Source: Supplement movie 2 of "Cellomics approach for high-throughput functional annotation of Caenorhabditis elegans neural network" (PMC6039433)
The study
The authors make C. elegans in which a brief heat shock induces Cre recombinase, so that each neuron switches on the light-activated channel ChR2-GFP at random. Each animal has a different labelling pattern. They film behaviour under blue light and later check by confocal microscopy which neurons carry ChR2-GFP.

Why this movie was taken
It is an example from the egg-laying assay. One adult transgenic worm (strain AYK338, N2 background) is filmed on an agar plate without bacteria, through a stereomicroscope in transmitted light above 600 nm. Blue light is turned on and off at 5 s intervals over 30 s; the printed label reads "Light OFF" or "Light ON". A filter keeps the blue light from the camera, so no fluorescence is seen. Single panel, grey-scale, no clock or scale bar. The paper does not caption the movie, so this animal's labelling pattern, and whether it received the ChR2 cofactor all-trans retinal, are not certain.

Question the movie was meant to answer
Does this worm lay eggs during the recording, and if so, how does this relate to the light periods?

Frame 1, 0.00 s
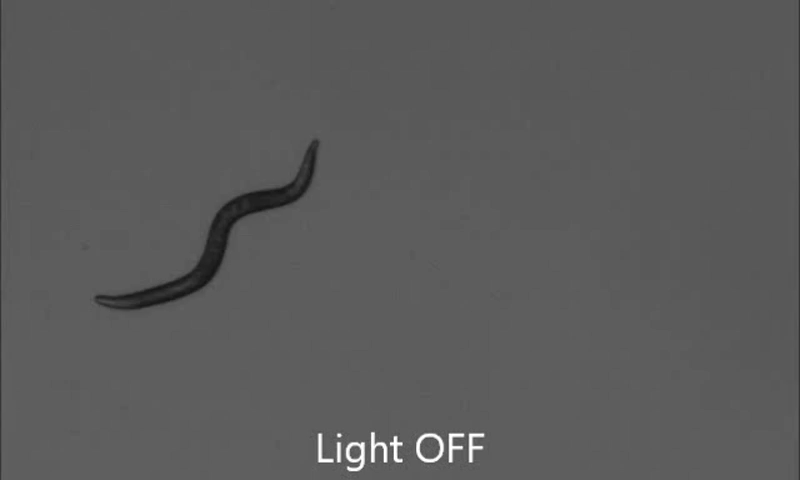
This adult hermaphrodite carries fertilised eggs in a uterus that opens through the mid-ventral vulva. From other work, egg release needs the vulval muscles to contract: the paired HSN motor neurons promote this with serotonin and neuropeptides, the cholinergic VC neurons also act on these muscles, and uv1 cells help restrain laying. Worms usually lay in bursts separated by long quiet periods, and absence of food, as here, suppresses laying. Blue light should open ChR2 and depolarise whichever neurons express it, if retinal is present; labelled HSNs would be an obvious route to laying. Because the background is N2, the worm's own LITE-1 photoreceptor could also drive avoidance, so a change in movement alone would not prove ChR2 activation.

At this light-off baseline, the worm holds the alternating bends of its crawling posture, produced by body-wall muscle contracting on one side while the opposite side relaxes. A single frame cannot show direction or speed. The blunter, paler end is probably the head and the finely tapered end the tail. Dense gut and reproductive tissue darken the midbody, but individual eggs and the vulva cannot be resolved. No laid egg is recognisable on the agar beside the worm.

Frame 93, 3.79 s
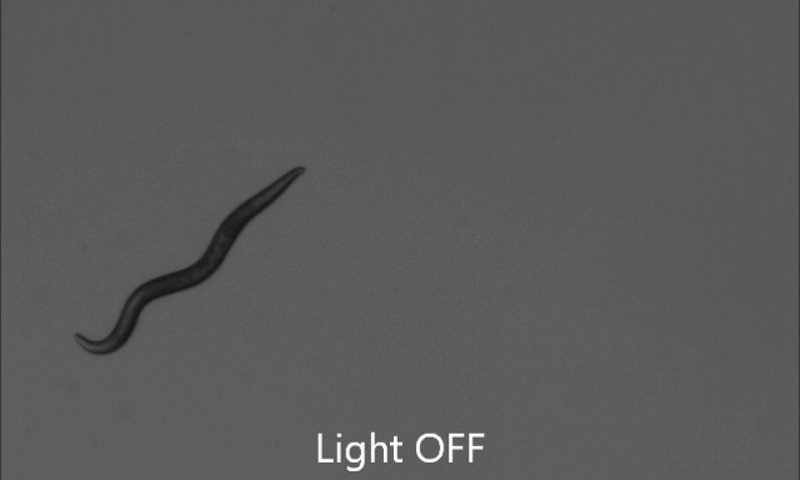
With the blue light still off, the worm crawls forward slowly, so this movement is its baseline rather than a response to the light. Its paler end leads, swinging to one side in the first 1.3 s and then curling to the other. The first swing leaves a new bend behind the head, while the old bend near the tail flattens and the tail is drawn along behind. This supports the earlier guess about which end is the head.

From other work, head motor neurons start such bends, and the B-type cholinergic motor neurons, promoted by AVB, pass them tailward, partly by sensing bending of the body just ahead. GABAergic D-type neurons relax the opposite muscle. That circuit is probably at work here, but the movie shows only its muscle output.

No egg appears on the agar exposed along its path. Faint pale patches in the midbody could be retained eggs, but gut or gonad could look similar. The vulval muscles have thus not expelled a recognisable egg during this baseline.

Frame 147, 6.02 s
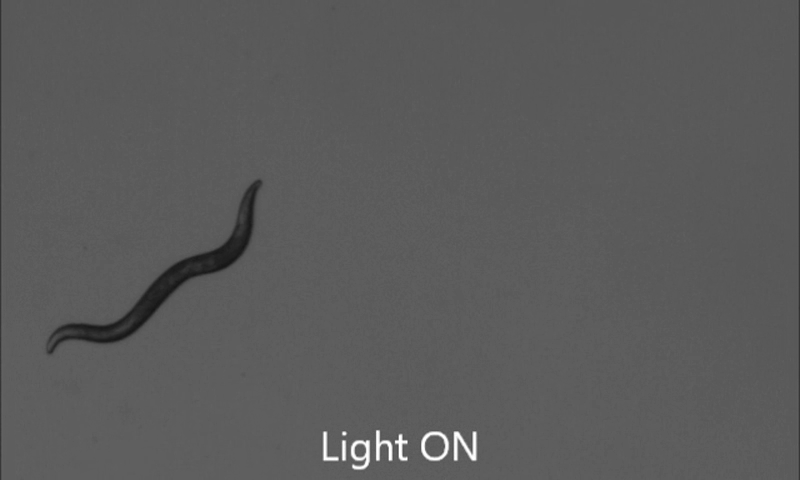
Blue light comes on between 4.90 and 5.27 s, and over the first second or so the worm simply keeps crawling forward, with no reversal or halt and its tail advancing at about the same pace as before. The head is still flexing from side to side: it straightens, curls back to its earlier side just before the light, then swings to the opposite side under light. Because such swings were already under way, this one need not be a light response. The midbody bend has passed toward the tail and deepened there, a change that also began in darkness, so the motor circuit still drives a forward wave.

ChR2 opens within milliseconds, so any activated neurons have not visibly overridden this programme; LITE-1 avoidance may take longer. That does not exclude HSN labelling, since muscle output alone cannot reveal it.

The pale midbody patches stay inside the body and no egg appears, so this early illumination has not yet triggered visible laying.

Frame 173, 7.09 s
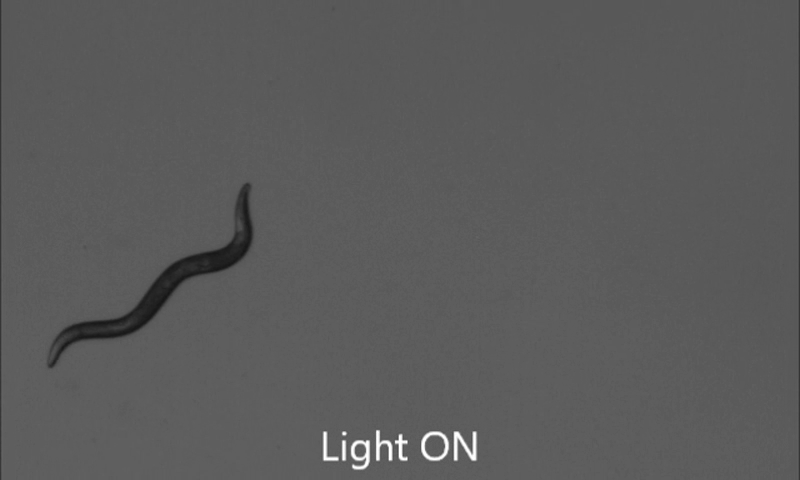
About 1.5 s into the light, the worm's forward crawl nearly stalls while its head keeps moving. The tail is drawn forward until about 6.5 s, then advances much less over the remaining half second, and the midbody hardly progresses. The head extends and straightens, then bends again to the same side, now with more of the neck. Head motor neurons are thus still driving muscle, and the body keeps its bends without reversing; only propulsion has weakened.

Light acting through ChR2 or LITE-1 could cause this delayed slowing, but spontaneous pausing is equally plausible after one light onset. From other work, VC activity slows locomotion around egg laying, so slowing could accompany vulval activity, but that is only a guess here. Whether it recurs at the next onset will be more telling.

The vulval muscles have expelled no visible egg so far, and the pale midbody patches remain inside the body.

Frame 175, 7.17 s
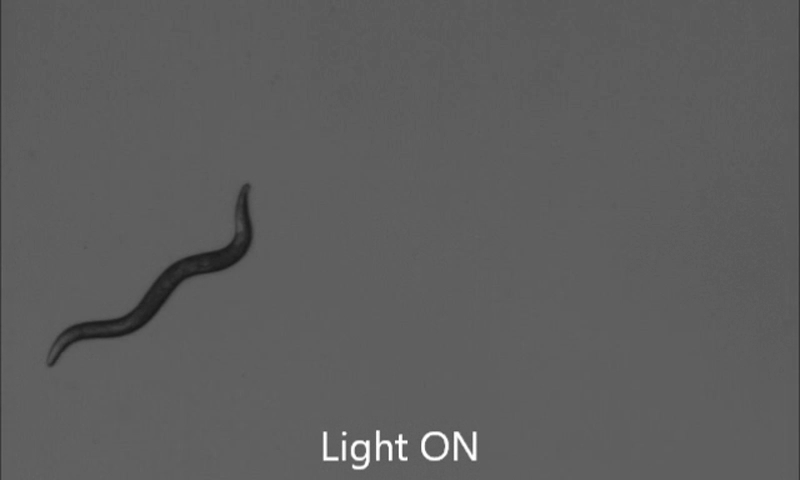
The worm holds essentially the same posture over these 0.08 s, still under blue light: head, midbody bends and tail tip all stay in place, with no reversal and no new bend. This fits the near-stall already noted but adds little to it, because a slowly crawling worm would also move very little in so short a time. The body-wall muscles are probably maintaining their existing pattern of contraction, and the retained bends show no sign of whole-body relaxation or of shortening by simultaneous contraction. Whether ChR2, LITE-1 or a spontaneous pause lies behind the slowing remains open.

No egg appears beside the midbody, so the vulval muscles have still not produced a visible laying event about 2 s into the light. The slight brightening of the agar is field-wide, so it is not evidence of ChR2-GFP or of anything the worm has released.

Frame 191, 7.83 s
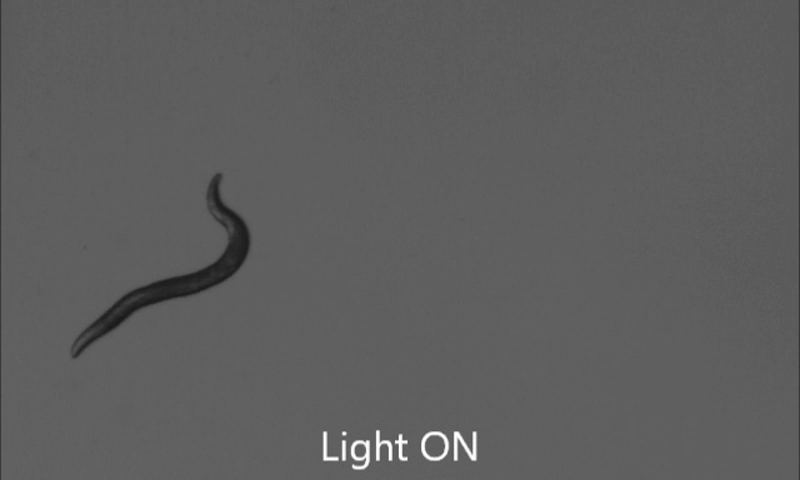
The worm has now switched from forward crawling to reversal, about 2 s into the light. The midbody begins sliding backward at about 7.2 s, the head swings sharply to one side between about 7.25 and 7.4 s, and the tail is backing by about 7.4 s. By 7.83 s the head has swung back and been pulled in toward the body. The bend just ahead of the tail deepens and stays almost fixed on the agar while more of the tail slides past it, so bends now travel from tail toward head.

In other work, AVA, AVD and AVE interneurons drive such backing through A-type motor neurons, while AVB-supported forward drive falls; that switch is probably occurring here. The preceding stall now looks more like this transition than VC-linked slowing. ChR2 in touch or nociceptive neurons or in AVA, LITE-1 avoidance, or a spontaneous reversal, common off food, could each explain it.

No egg appears on the agar. Locomotion has changed during the light without visible laying, but one onset cannot show that the light caused it.

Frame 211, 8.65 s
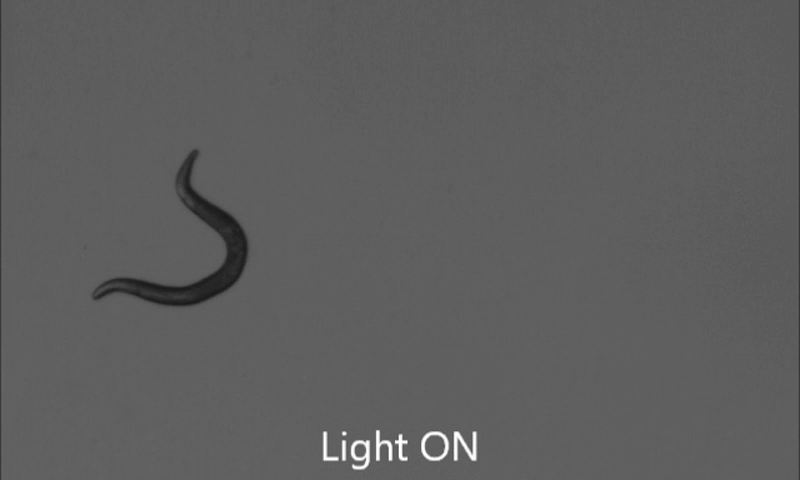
The worm is now in sustained reversal, 3-4 s into the light. Its tail keeps backing away and picks up speed after about 8.4 s, while the deep midbody bend and the neck bend stay nearly fixed on the agar and the body slides through them. The neck forms that bend abruptly between 7.95 and 8.12 s; it then ends up close to the head tip as the head is drawn in. A-type motor neurons probably sustain this tail-to-head wave.

Tyramine from RIM suppresses head swings in touch-evoked escape. The abrupt neck bend might mean such suppression is weak here, but it could equally be the backward wave reaching the head. The midbody curve has deepened, without a turn yet.

The persistence of backing does not separate ChR2, LITE-1 and chance. The vulval muscles have still expelled no visible egg, and the pale patches remain inside.

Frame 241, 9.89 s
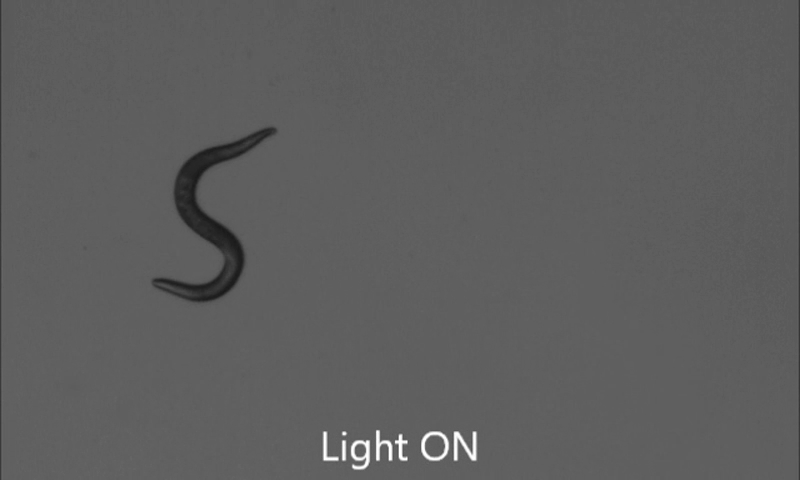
The worm is still reversing 4.6-5 s into the light, and the reversal has now lasted about 2.5 s. Its tail backs away in a new direction and the head is drawn after it, fastest from about 9.1 to 9.5 s and then more slowly. The bend behind the tail holds its place on the agar and deepens as more body slides into it, so it now lies farther forward on the worm. The former midbody bend is now closer to the head and tighter, and a slight counter-bend begins at the tail.

The neck bend disappears by about 9.1 s, leaving the head almost straight. This favours the earlier idea that it was the backward wave running off the head, and is compatible with RIM quieting head swings without proving it. A-type motor neurons probably still drive this wave. In other work, long reversals often end in an omega turn, but none is visible.

The pale midbody spots travel with the body, so they are internal, possibly eggs. None has been laid.

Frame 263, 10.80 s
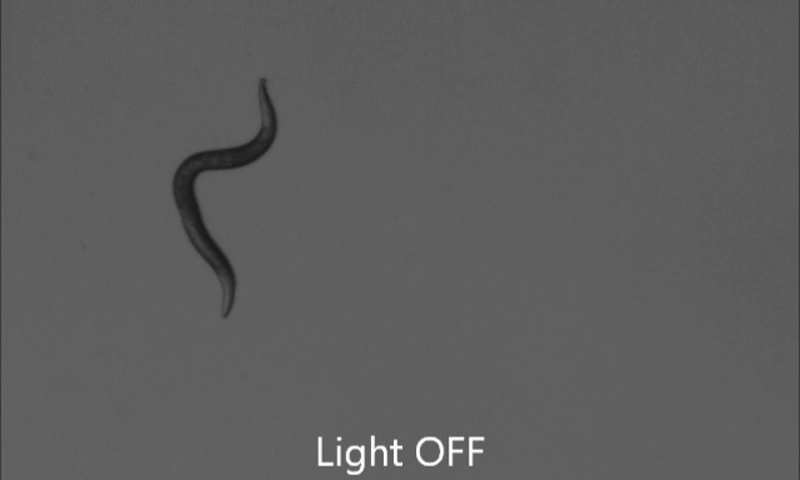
The worm keeps reversing after the blue light goes off between 10.18 and 10.34 s, so the reversal, now about 3.5 s long, does not need continuing illumination. Its tail backs away slowly at first, faster from about 10.2 to 10.5 s, then less steadily. The bend in the middle of the body holds its place on the agar while body slides backward through it, and the slight counter-bend at the tail deepens into a full bend: A-type motor neurons are probably launching a fresh tail-to-head wave. The front bend shrinks as it runs toward the head, which swings round quickly after 10.63 s and now nearly lines up with the neck. No omega turn has formed.

ChR2 closes within tens of milliseconds, so persistent activity in the AVA-type backward circuit could carry the movement on, as it would after a LITE-1 or spontaneous trigger; the offset does not separate these.

No egg appears on the agar, so the first light period ended without visible laying.

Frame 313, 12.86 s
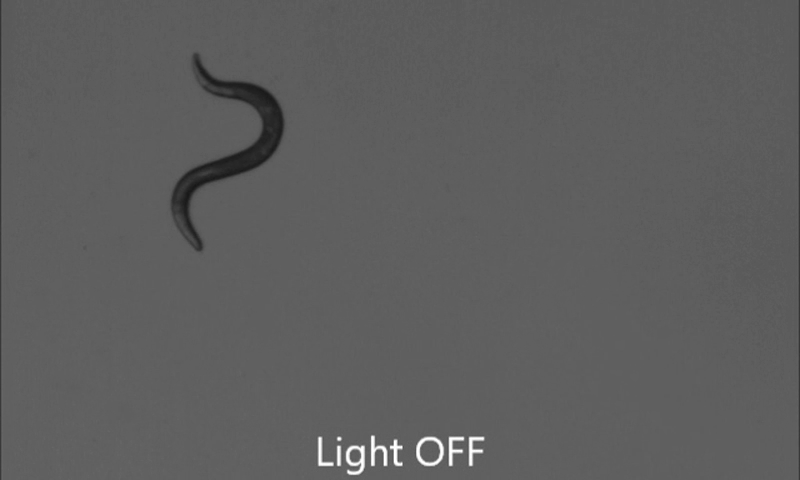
The worm is still reversing about 2.5 s after the blue light went off, so the backward run has now lasted roughly 5.5 s, but its drive has become uneven. The tail backs away steadily until about 11.5 s, creeps for the next second, then moves a little faster at the end. The large body bend keeps its place on the agar while body slides backward through it, and a new counter-bend forms near the tail, so A-type motor neurons are probably still feeding the tail-to-head wave.

The head curls strongly to one side by 11.50 s, unwinds by 12.16 s, and is then drawn in quickly as a bend deepens in the neck. Its curl forms ahead of the body bend and is gone before that bend tightens at the neck, so head motor neurons are probably partly independent of the wave now. This weakens the idea that RIM is still suppressing head swings. It could be a failed attempt to end the reversal, but no forward run or omega turn follows.

The pale midbody spots stay inside, and no egg is laid.

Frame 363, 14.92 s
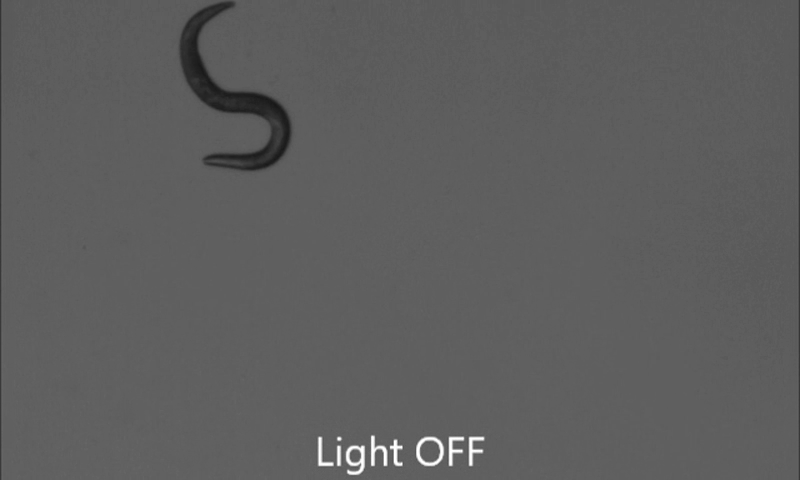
The worm keeps reversing in darkness, now roughly 7.5 s after backing began and more than 4.5 s after the blue light went off. Its tail retreats steadily, moves fastest between about 14.2 and 14.6 s, then slows. The large bend stays nearly fixed on the agar and tightens as body slides through it, while the counter-bend behind it grows into a full curve. A-type motor neurons are thus probably still launching complete tail-to-head waves, with the AVA-type backward circuit in a persistent state. The neck bend shrinks into the head and is gone by about 14.6 s, leaving the head straight, as in the earlier wave.

The tight bend behind the head could precede an omega turn, but the head does not fold against the body. Because backing already fills this dark period, the next onset will not cleanly test whether light starts reversals, as I had hoped.

The pale spots move with the midbody, and no egg is laid.

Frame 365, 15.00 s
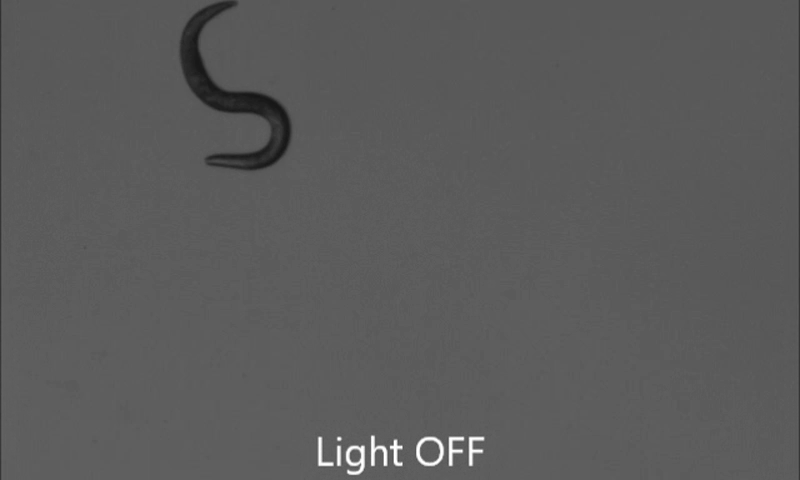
The worm is still backing slowly in darkness. Over these 0.08 s its tail tip advances very slightly along its backward path, and the straight head is drawn a similar small distance toward the tight bend behind it, while both large body bends keep their place on the agar. The body-wall muscles are therefore probably still carrying the same tail-to-head wave under A-type motor neuron drive. The interval is too short to show whether the slowing seen just before is a pause or the start of the end of the reversal. The head shows no new swing, and no omega turn has begun.

The agar dims slightly across the whole field with the light still off, so this is an imaging effect and not a stimulus. The vulval muscles expel no visible egg, and this posture is the starting state for the next light period.

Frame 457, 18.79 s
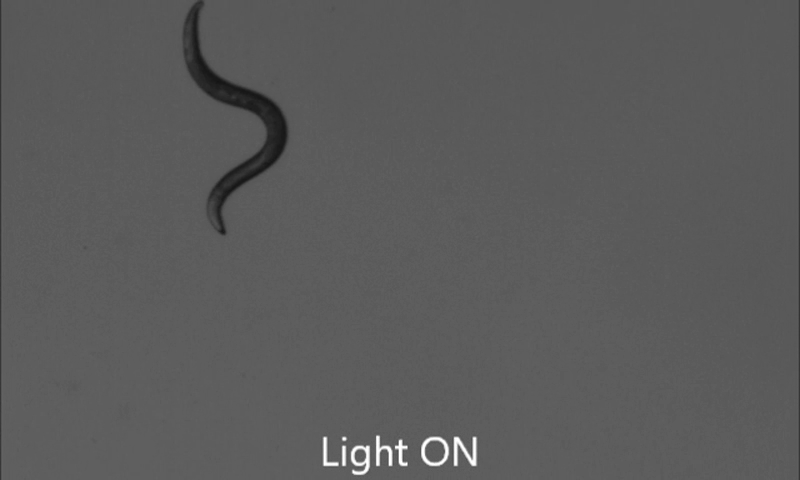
The worm ends its roughly 8 s reversal in darkness and then crawls forward under blue light. Backing stops at about 15.1 s and the head starts to push out by about 15.2 s, roughly 0.3 s before the light comes on between 15.41 and 15.49 s, so the light cannot have triggered this switch. The tight bend behind the head opens as the head pushes out, so no omega turn follows. The head then curves to the other side, starting a counter-bend that lengthens toward the neck. The midbody barely advances until about 16.5 s and progress stays slow until about 17.5 s, then quickens: the tail is drawn in and the midbody slides forward through its nearly fixed bend. AVA-type activity has probably fallen, letting AVB and B-type motor neurons propagate waves from the head.

Forward crawling gave way to backing during the first light period; this one has brought no new reversal over more than 3 s. That weakens direct ChR2 drive of AVA and reliable LITE-1 avoidance, though worm state or adaptation could matter.

The pale spots travel with the midbody, and no egg is laid.

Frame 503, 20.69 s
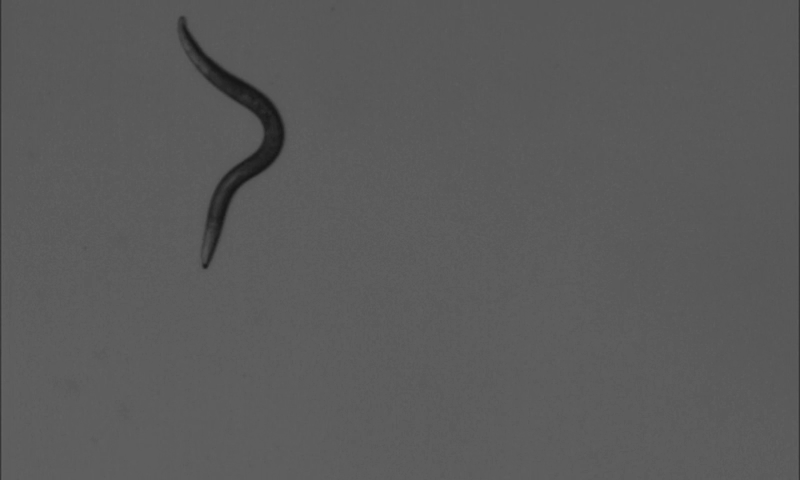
The worm keeps crawling forward through the end of the second light period, but with waning thrust. The tail is drawn in behind the body until about 19.7 s, then progressively less, and barely moves by the end. The light is still marked on at 20.60 s and its label is gone by 20.69 s, so the slowing began under illumination and is not an offset response.

The head stays active: it deepens its curl until about 19.4 s, swings rapidly to the other side, then straightens. The neck bend opens while the large midbody bend holds its place on the agar. Head motor neurons are thus probably still bending the front, while AVB/B-type drive of the body wave weakens. A similar loss of progress preceded the first reversal, so another switch could follow, but none has begun. The full second illumination evoked no reversal, which further weakens a reliable LITE-1 or ChR2-driven backing response.

The pale spots move with the midbody and no egg appears, so neither light period has produced visible laying.

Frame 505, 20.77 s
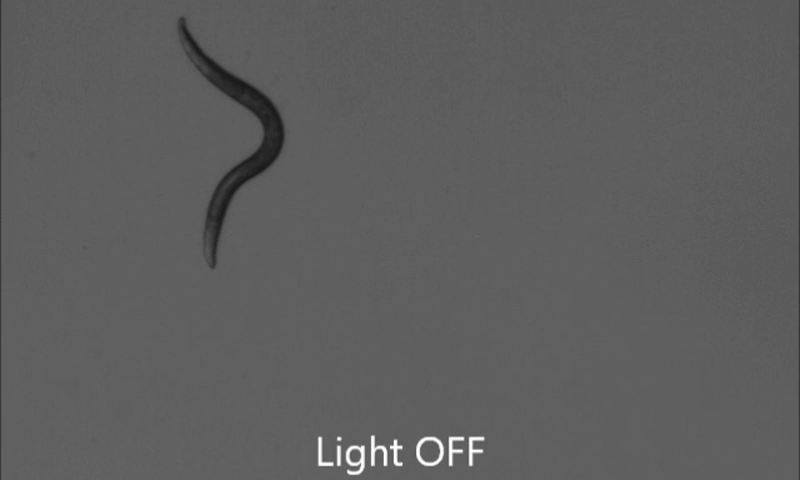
The worm's head is still bending while the rest of its body stays almost still. Over 0.08 s, the head tip swings by a fraction of a body width toward the inner side of the shallow neck curve, while the midbody bend keeps its place on the agar and the tail barely moves. Head motor neurons are thus probably driving local muscle contraction without propulsion from the body wave, which supports the earlier split between head bending and weakening forward drive. The swing could be the start of the next forward wave or just a sideways search during a pause; the interval is too short to tell. No reversal has begun.

The light-off label has now appeared, so the light ended within the last 0.2 s. Similar swings occurred before it, so this one need not be an offset response.

The vulval muscles have expelled no visible egg.

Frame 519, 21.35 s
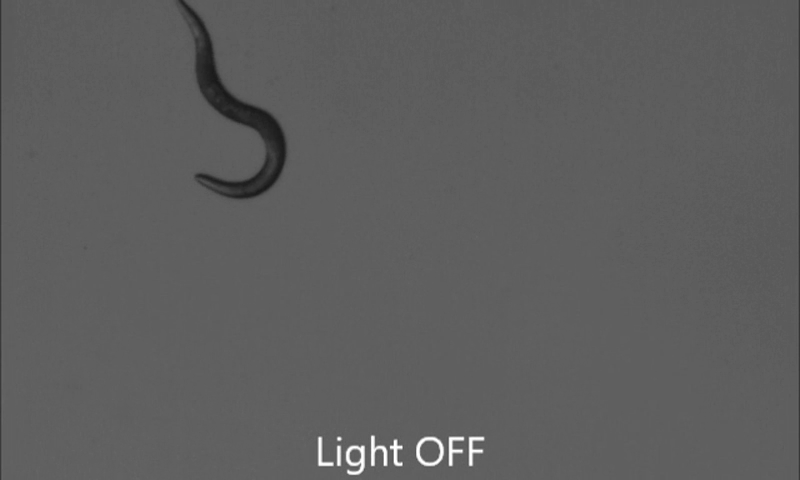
The worm has switched to its second reversal, just after the blue light went off. Its head begins to draw in by 20.85 s, and by 21.06 s the tail has backed out of view. The midbody bend stays nearly fixed on the agar while the body slides tailward through it, and a counter-bend forms toward the tail. AVA-type activity has probably risen again, with A-type motor neurons starting a tail-to-head wave. The neck's shallow counter-bend disappears as the head swings sharply to the opposite side between 20.98 and 21.06 s; uneven playback may exaggerate that speed. The head then curls more slowly, without touching the body or making an omega turn.

The swing seen at 20.77 s therefore preceded backing, not a new forward wave. An offset response is possible, but the stall began under light. The first reversal started about 2 s after light onset, so the two share no simple relation to light, and spontaneous switching becomes more plausible.

The pale spots remain inside the midbody, and no egg is laid.

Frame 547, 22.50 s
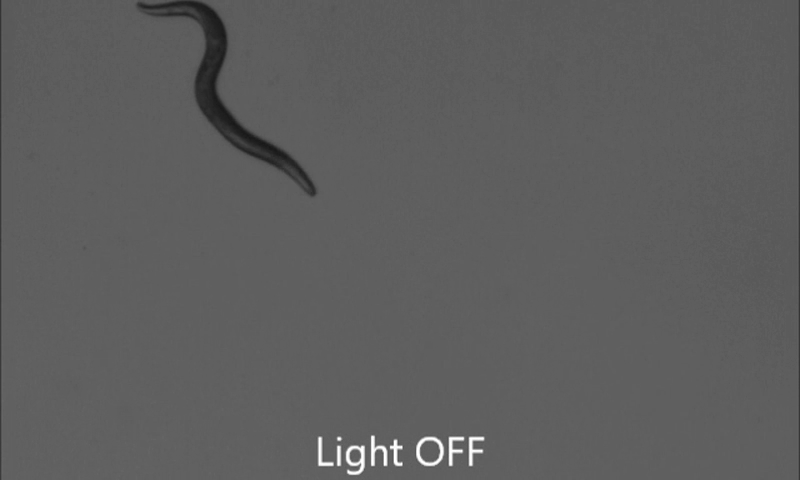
The worm continues its second reversal in darkness, about 1.7 s after it began. The pale midbody spots move tailward while the midbody bend holds its place on the agar, so the body is sliding backward through that bend. The counter-bend behind it grows into a full curve that carries the tail off in a new direction, and the tail tip is back in view by 22.50 s. A-type motor neurons are thus probably still sending waves from tail to head.

The head is first drawn back around its curl, then sweeps outward fastest between about 21.7 and 22.1 s, ending almost straight. The curl shortens toward the head tip as it opens, so it looks mostly like the backward wave running off the head, as in the first reversal, rather than an independent swing or an approaching omega turn. Head motor neurons may still add to the sweep.

The midbody stays in view throughout, and no egg appears beside it.

